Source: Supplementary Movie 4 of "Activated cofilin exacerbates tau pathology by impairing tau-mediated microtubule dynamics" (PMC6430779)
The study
The authors study how cofilin, a protein that severs actin filaments, relates to the microtubule-binding protein tau, using purified proteins, cultured cells, mouse neurons, mice and C. elegans. In the worms they measure movement with or without a human tau transgene (hdEx82), and with or without RNAi against unc-60, the worm cofilin gene.

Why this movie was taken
It is the reference condition of the worm motility assay: an N2 (wild-type Bristol) worm fed bacteria carrying the empty control RNAi vector, so no human tau and no unc-60 knockdown. Worms were age-synchronized 8-day adults, moved to a fresh NGM agar plate, left for 30 min and recorded at room temperature (about 22 °C). Single panel, transmitted-light view, no fluorescent marker; the yellow-brown colour reports nothing. The assay recordings lasted 1 min, but the time covered by this file and its frame interval are not stated. No clock or scale bar is visible in the frames seen.

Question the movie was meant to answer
How does a control worm move on the plate, in posture, direction and speed?

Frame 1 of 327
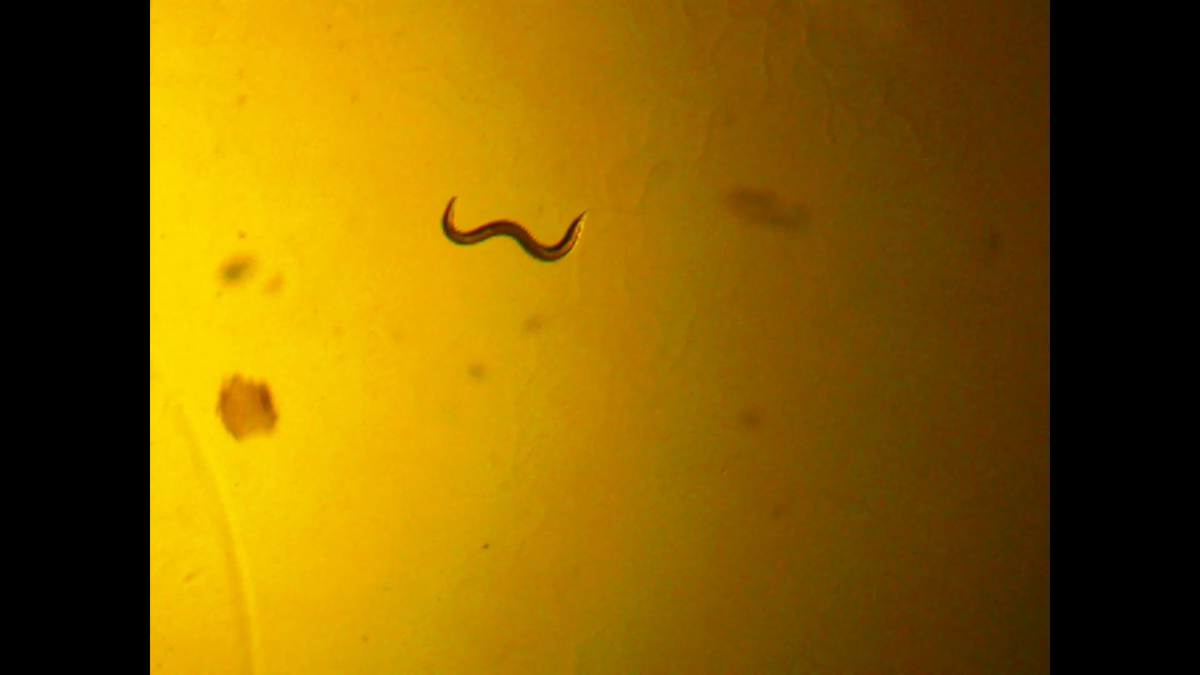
This adult *C. elegans* crawls on agar by passing bends along its body, using about 95 body wall muscle cells arranged in four lengthwise strips. Cholinergic motor neurons contract muscle on one side while GABAergic neurons relax the opposite side. Because the worm lies on its side, the bends are dorsoventral and stay in the plane of the agar. The pressurised body and elastic cuticle keep its length nearly constant, and the surface resists sideways slip, so a wave travelling toward the tail drives the animal forward; reversing the wave backs it up.

The assay tests whether human tau and loss of UNC-60 cofilin alter this output. Actin turnover matters in neurons and, from other work, the muscle isoform UNC-60B helps organise the sarcomeres. This worm has neither change, so it sets the baseline for an 8-day adult, an age when some decline in movement is already possible.

The worm now holds a smooth wave of three alternating bends, deepest near one end, with no kinked or slack segment, so its muscles are holding coordinated dorsoventral bends. Faint grooves beyond its finely pointed, paler end may be earlier tracks, making that end probably the tail. A single frame cannot show direction or speed.

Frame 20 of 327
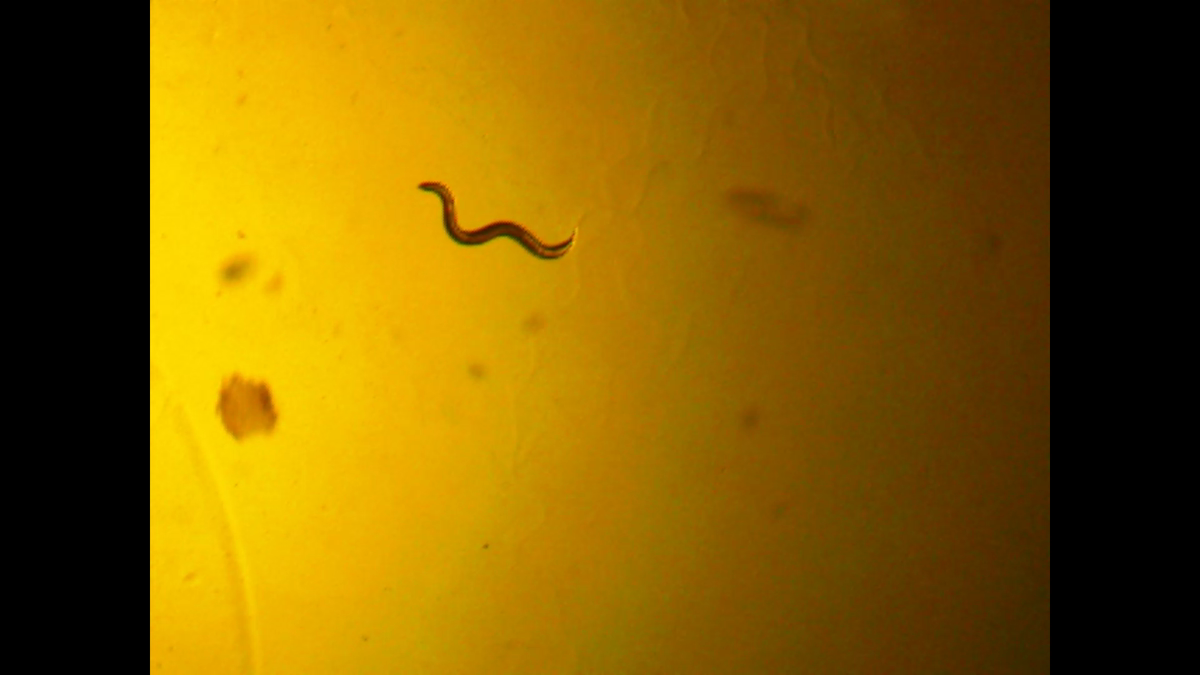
The worm is crawling forward, led by its darker, blunter end, which supports the earlier guess that the fine, pale end is the tail. The head first opens out its curl, passes through straight, then bends the opposite way, so head and neck muscle activity has switched between the dorsal and ventral sides and started a new bend. Behind it, the mid-body bends stay almost fixed on the agar while the body slides through them. Relative to the body, the wave is therefore moving tailward with little slip, and the tail follows the curve the body has already made as the last bend shortens.

In other work, AVB interneurons and B-type motor neurons drive forward crawling, with each segment sensing the bend ahead and copying it (reviewed in PMC5780042); that is probably happening here. The body advances about a seventh of its length in 19 frames, with no pause or reversal, but absolute speed needs the missing time scale.

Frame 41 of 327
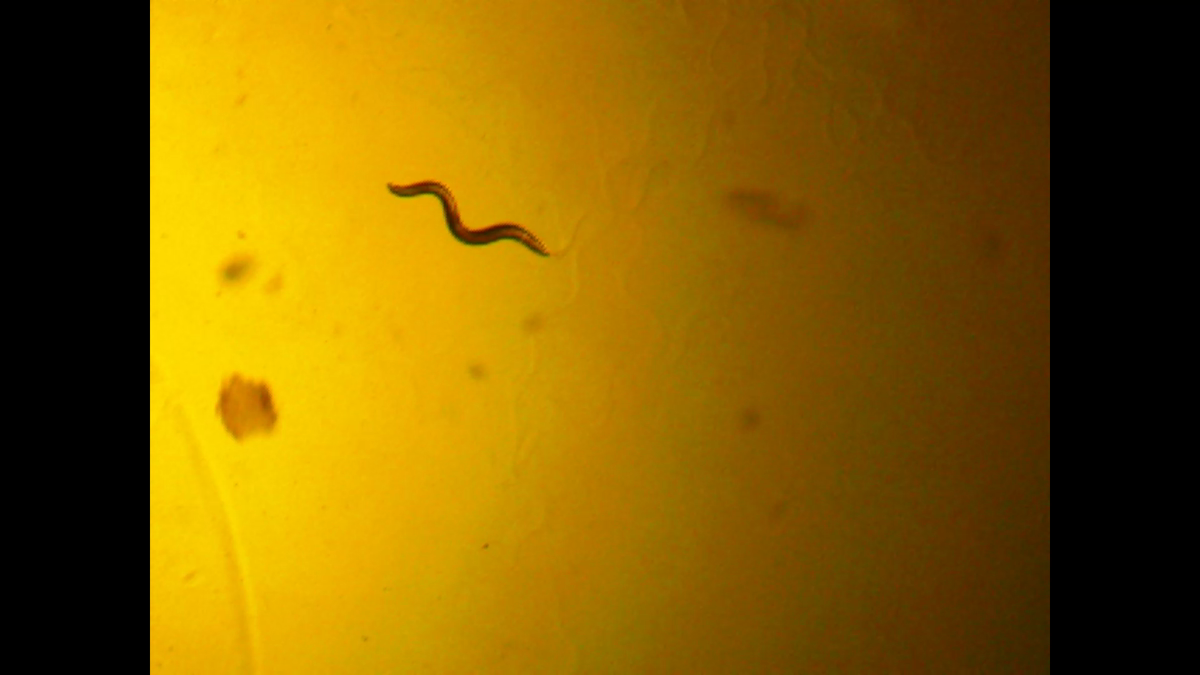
The worm keeps crawling forward, and its neuromuscular wave has shifted along the body by part of a cycle. The bend begun at the head is now an established neck bend. The head first flexes further toward the inside of that curve, then straightens as it extends, and by the end the nose tips slightly the opposite way, which probably starts the next half-wave. At the other end, the last bend leaves the body as the tail slides out of it, so a new anterior bend replaces the one lost behind.

The two mid-body bends again stay nearly fixed on the agar, so most of the muscle work becomes forward travel. The withdrawing tail exposes a faint groove along the curve it just occupied, which strengthens the reading of those lines as tracks and that end as the tail. The worm gains about a seventh of a body length in 21 frames without pause or reversal, close to the earlier pace and somewhat faster in the second half, probably reflecting sustained forward-circuit drive.

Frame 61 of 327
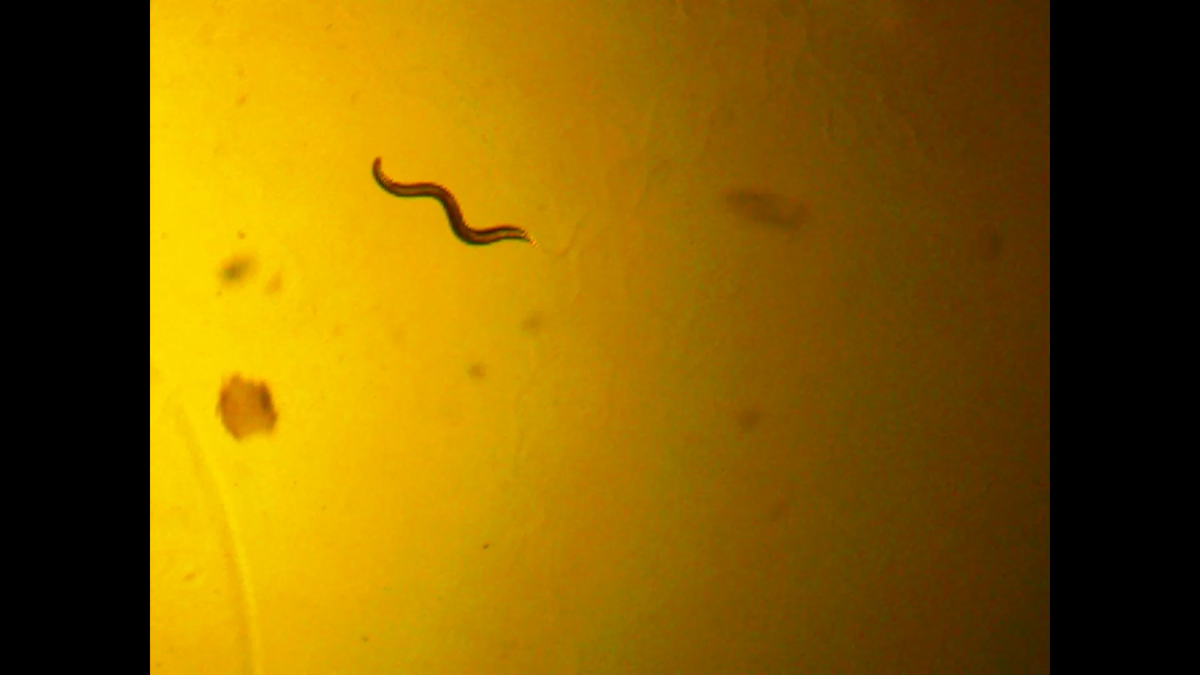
The worm is still crawling forward, and its head is now building the next half-wave, supporting the earlier guess from the slight nose tip. The build-up is not smooth: the nose flexes toward the new side, relaxes to nearly straight in line with the neck, then flexes again to the same side, more strongly, into a tight hook. In other work, SMD motor neurons of the head drive quick head casts nested within the slower body wave (PMC7014571); that probably explains the two-step flexion, and it may also steer or sample the surface.

The neck and mid-body bends again stay almost fixed on the agar while the tail follows, flattening its last curve and leaving a groove behind. The body gains about an eighth of its length in 20 frames, only slightly less per frame than in the previous interval and with no reversal. Forward drive is therefore essentially sustained; so small a difference cannot show a slowdown.

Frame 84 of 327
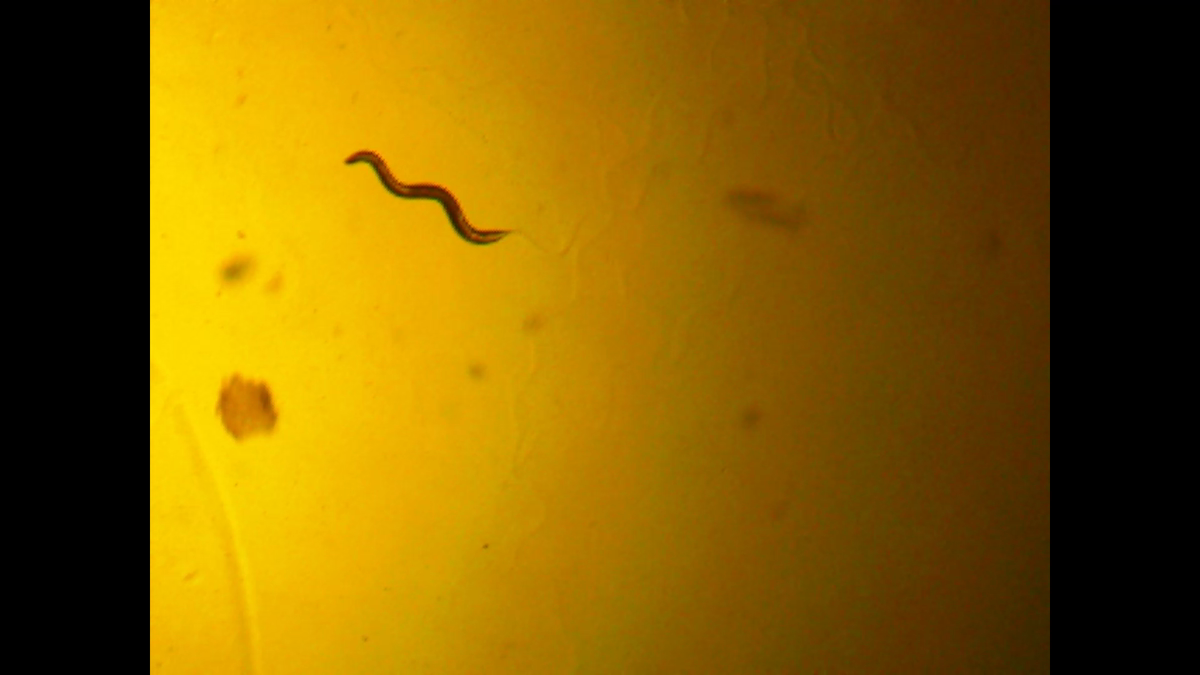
The worm keeps crawling forward, and its head now starts the next half-wave on the opposite side. The hooked head uncurls until it is nearly straight, the nose tips across, and the new bend deepens without the relaxation seen in the previous build-up. This suggests that one set of dorsal or ventral head muscles relaxes as the opposing set takes over. Stretch feedback from the bent head may help trigger such reversals, but the frames cannot test this.

The hook from the last interval is now the neck bend and stays almost where it formed on the agar, so that flexion became part of the travelling wave rather than remaining only a local head swing. Further back, the tail flattens its last curve and withdraws along the groove. The body gains about an eighth of its length in 23 frames without reversal. Forward drive is sustained, but its output has eased gradually, to about three quarters of the pace at the start.

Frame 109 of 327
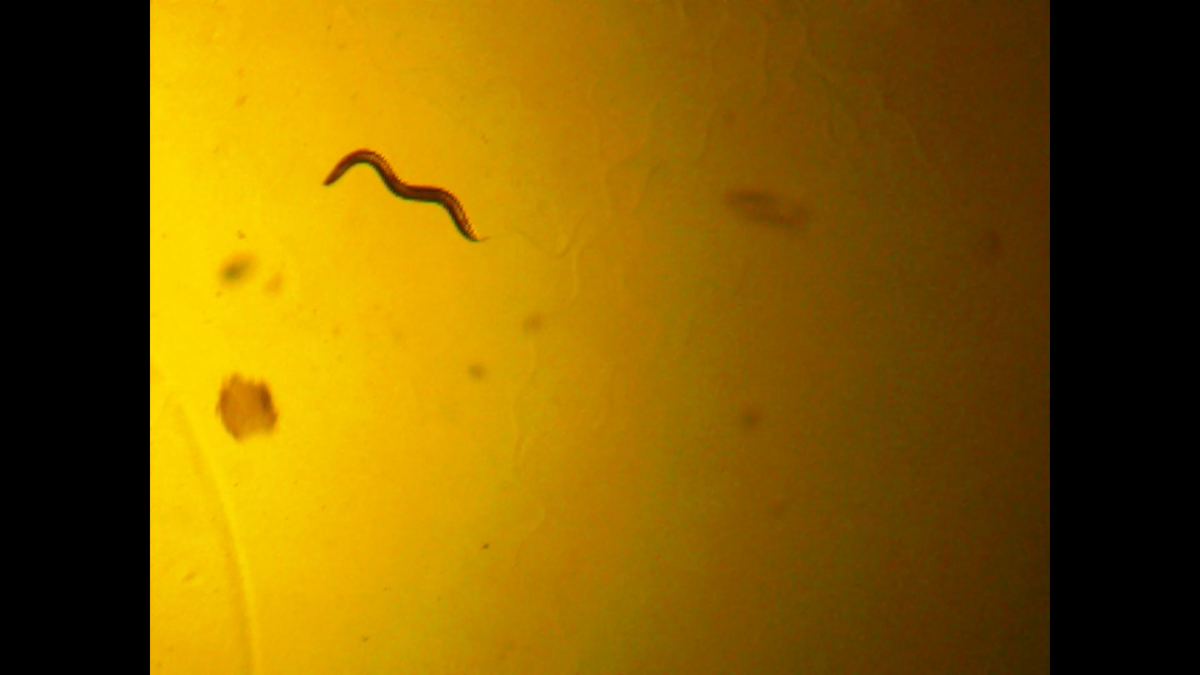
The worm keeps crawling forward and extends the new head bend into a broad curve, but again in steps. The head flexes into a hook, opens out as the nose advances, flexes again slightly to the same side, then straightens beyond the curve. The smooth build-up noted last time was therefore only its first part, and small swings on top of the slower body wave now appear in two successive half-waves, on opposite sides. The second flexion here is shallow, so it supports only modestly the idea that head muscles receive a faster rhythm of their own, probably from head motor neurons, while the neck passes on mainly the slower bend.

The neck and mid-body bends stay nearly fixed on the agar, so the small head swings barely disturb propulsion. The tail slides almost completely out of its last curve, exposing more of the groove. The body gains about a seventh of its length in 25 frames without reversal, close to the recent pace, so this control worm sustains coordinated forward crawling without yet returning to its faster earlier pace.

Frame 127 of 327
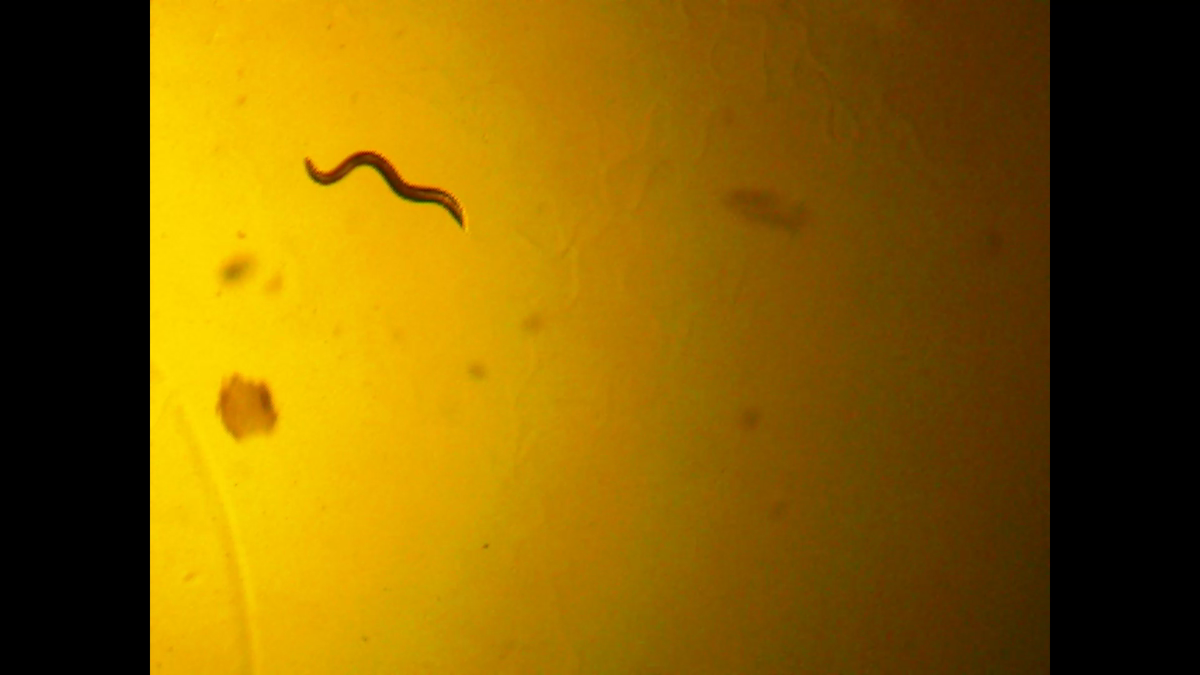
The worm keeps crawling forward and its head switches sides again, completing one dorsoventral cycle: the nose crosses to the side it last crossed to around frame 37, so one head oscillation takes roughly 75 frames. The straightened head extends, the nose tips across, and flexion then deepens into a hook with no clear relaxation. The stepwise swings are therefore not obvious in this half-wave so far, although they appeared later in the last one. Probably the opposing head muscles are taking over, with inhibition letting the previously contracted side lengthen.

The broad head curve of the last interval is now the neck bend, still almost where it formed on the agar, while the tail enters the mid-body's path and its last bend shortens. The body gains about a tenth of its length in 18 frames without reversal. That is similar to the recent pace, so forward drive and grip on the agar remain steady in this control animal.

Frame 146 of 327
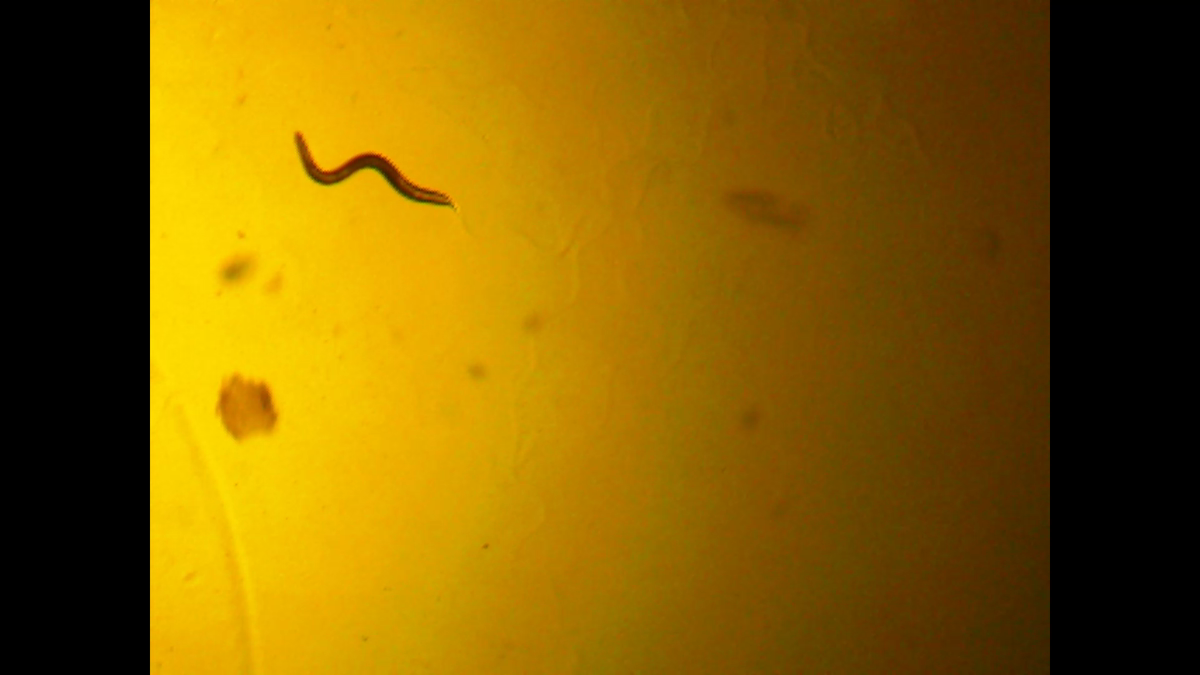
The worm keeps crawling forward and turns its newest head flexion into an established neck bend. The head curls slightly further toward the inside of that curve, then opens out as it extends. The nose tips slightly to the opposite side before the head lines up nearly straight, leaning outward. The flexed side is therefore probably relaxing and the opposing head muscles beginning to take over, but no new half-wave has formed. Because this head has re-flexed to the same side before, the outward tip could instead be another small swing of the nose.

The neck and mid-body bends stay almost fixed on the agar while the tail withdraws from its last curve, exposing a short groove and leaving the posterior body only gently bent. Forward travel of about an eighth of a body length in 19 frames, again without pause or reversal, is slightly faster per frame than in the last few intervals and nearly back to the early pace. Forward drive therefore drifts up and down modestly rather than having settled at a lower level.

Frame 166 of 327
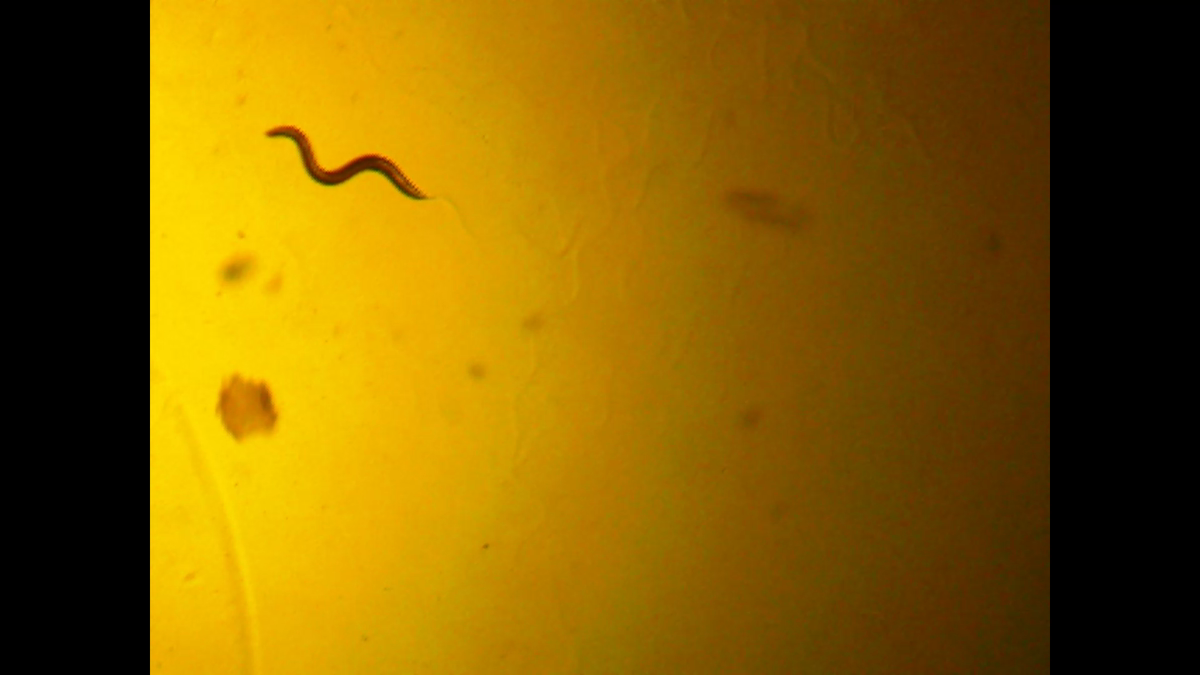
The worm keeps crawling forward, and its head now commits to the next half-wave. This favours the reading that the slight outward tip of the nose last time was the opposing head muscles taking over, rather than another brief swing. The nose tips further across and flexion deepens into a rounded bend. The head then mainly extends, lengthening the curve with little further change in nose angle and no clear relaxation. This switch comes nearly 80 frames after the last one to this side, close to the earlier cycle estimate of about 75, so the head rhythm is fairly regular.

The neck and mid-body bends stay almost fixed on the agar, while the tail slides out of its shallow last curve and exposes more groove. The new anterior bend thus replaces one lost behind, keeping about three along the body. The tail gains about an eighth of a body length in 20 frames without reversal, perhaps slightly above the recent pace. Its steady gain suggests sustained forward drive.

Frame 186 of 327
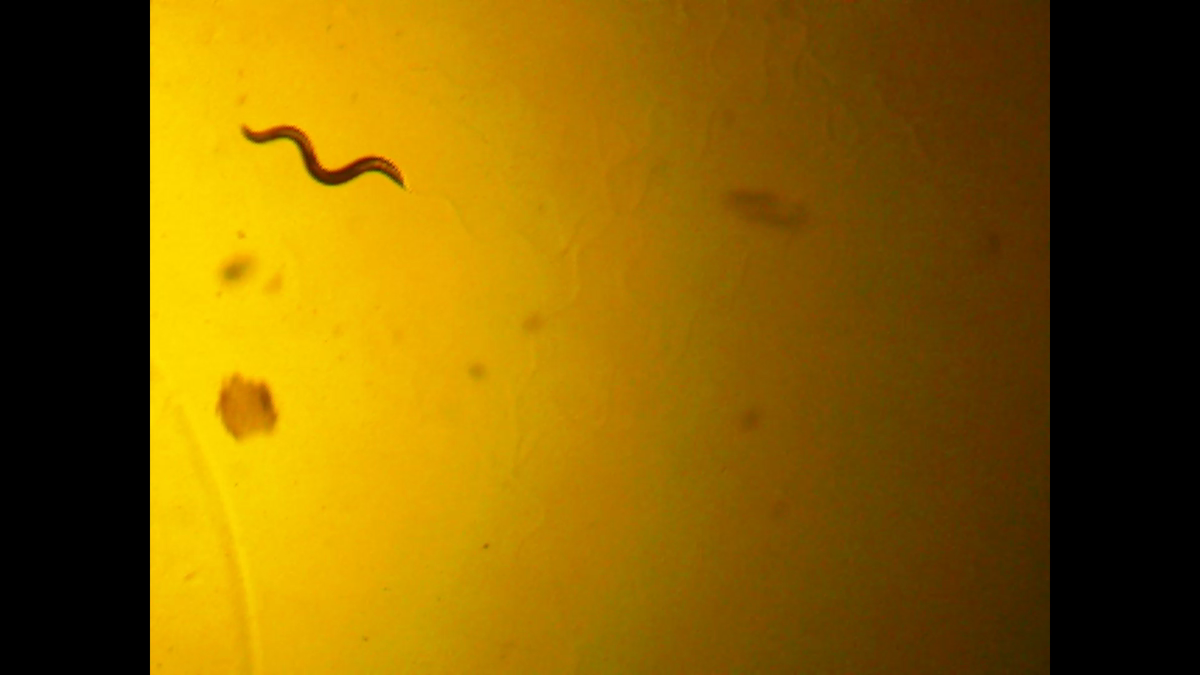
The worm keeps crawling forward, and its head switches sides again. The nose first swings further toward the inside of the current curve, but the bend between head and neck does not deepen, so the swing comes mainly from the still-bent head advancing around its own curve. The bend then straightens and the nose tips across into a small hook, the start of the next half-wave. Muscle on the flexed side is probably giving way to the opposing set. In other work, head oscillation is modelled as a switch triggered when a stretch signal combining bend and its rate of change reaches a threshold (PMC8560089); the sequence is compatible with that but does not test it.

The crossover comes about 65 frames after the last one to this side, and the half-wave just ended lasted only about 27 frames, shorter than the ones before, so the rhythm varies from one half-wave to the next. The curve just vacated by the head is now the neck bend, fixed on the agar, while the tail leaves its last shallow curve. Travel of about an eighth of a body length in 20 frames, without reversal, shows steady drive.

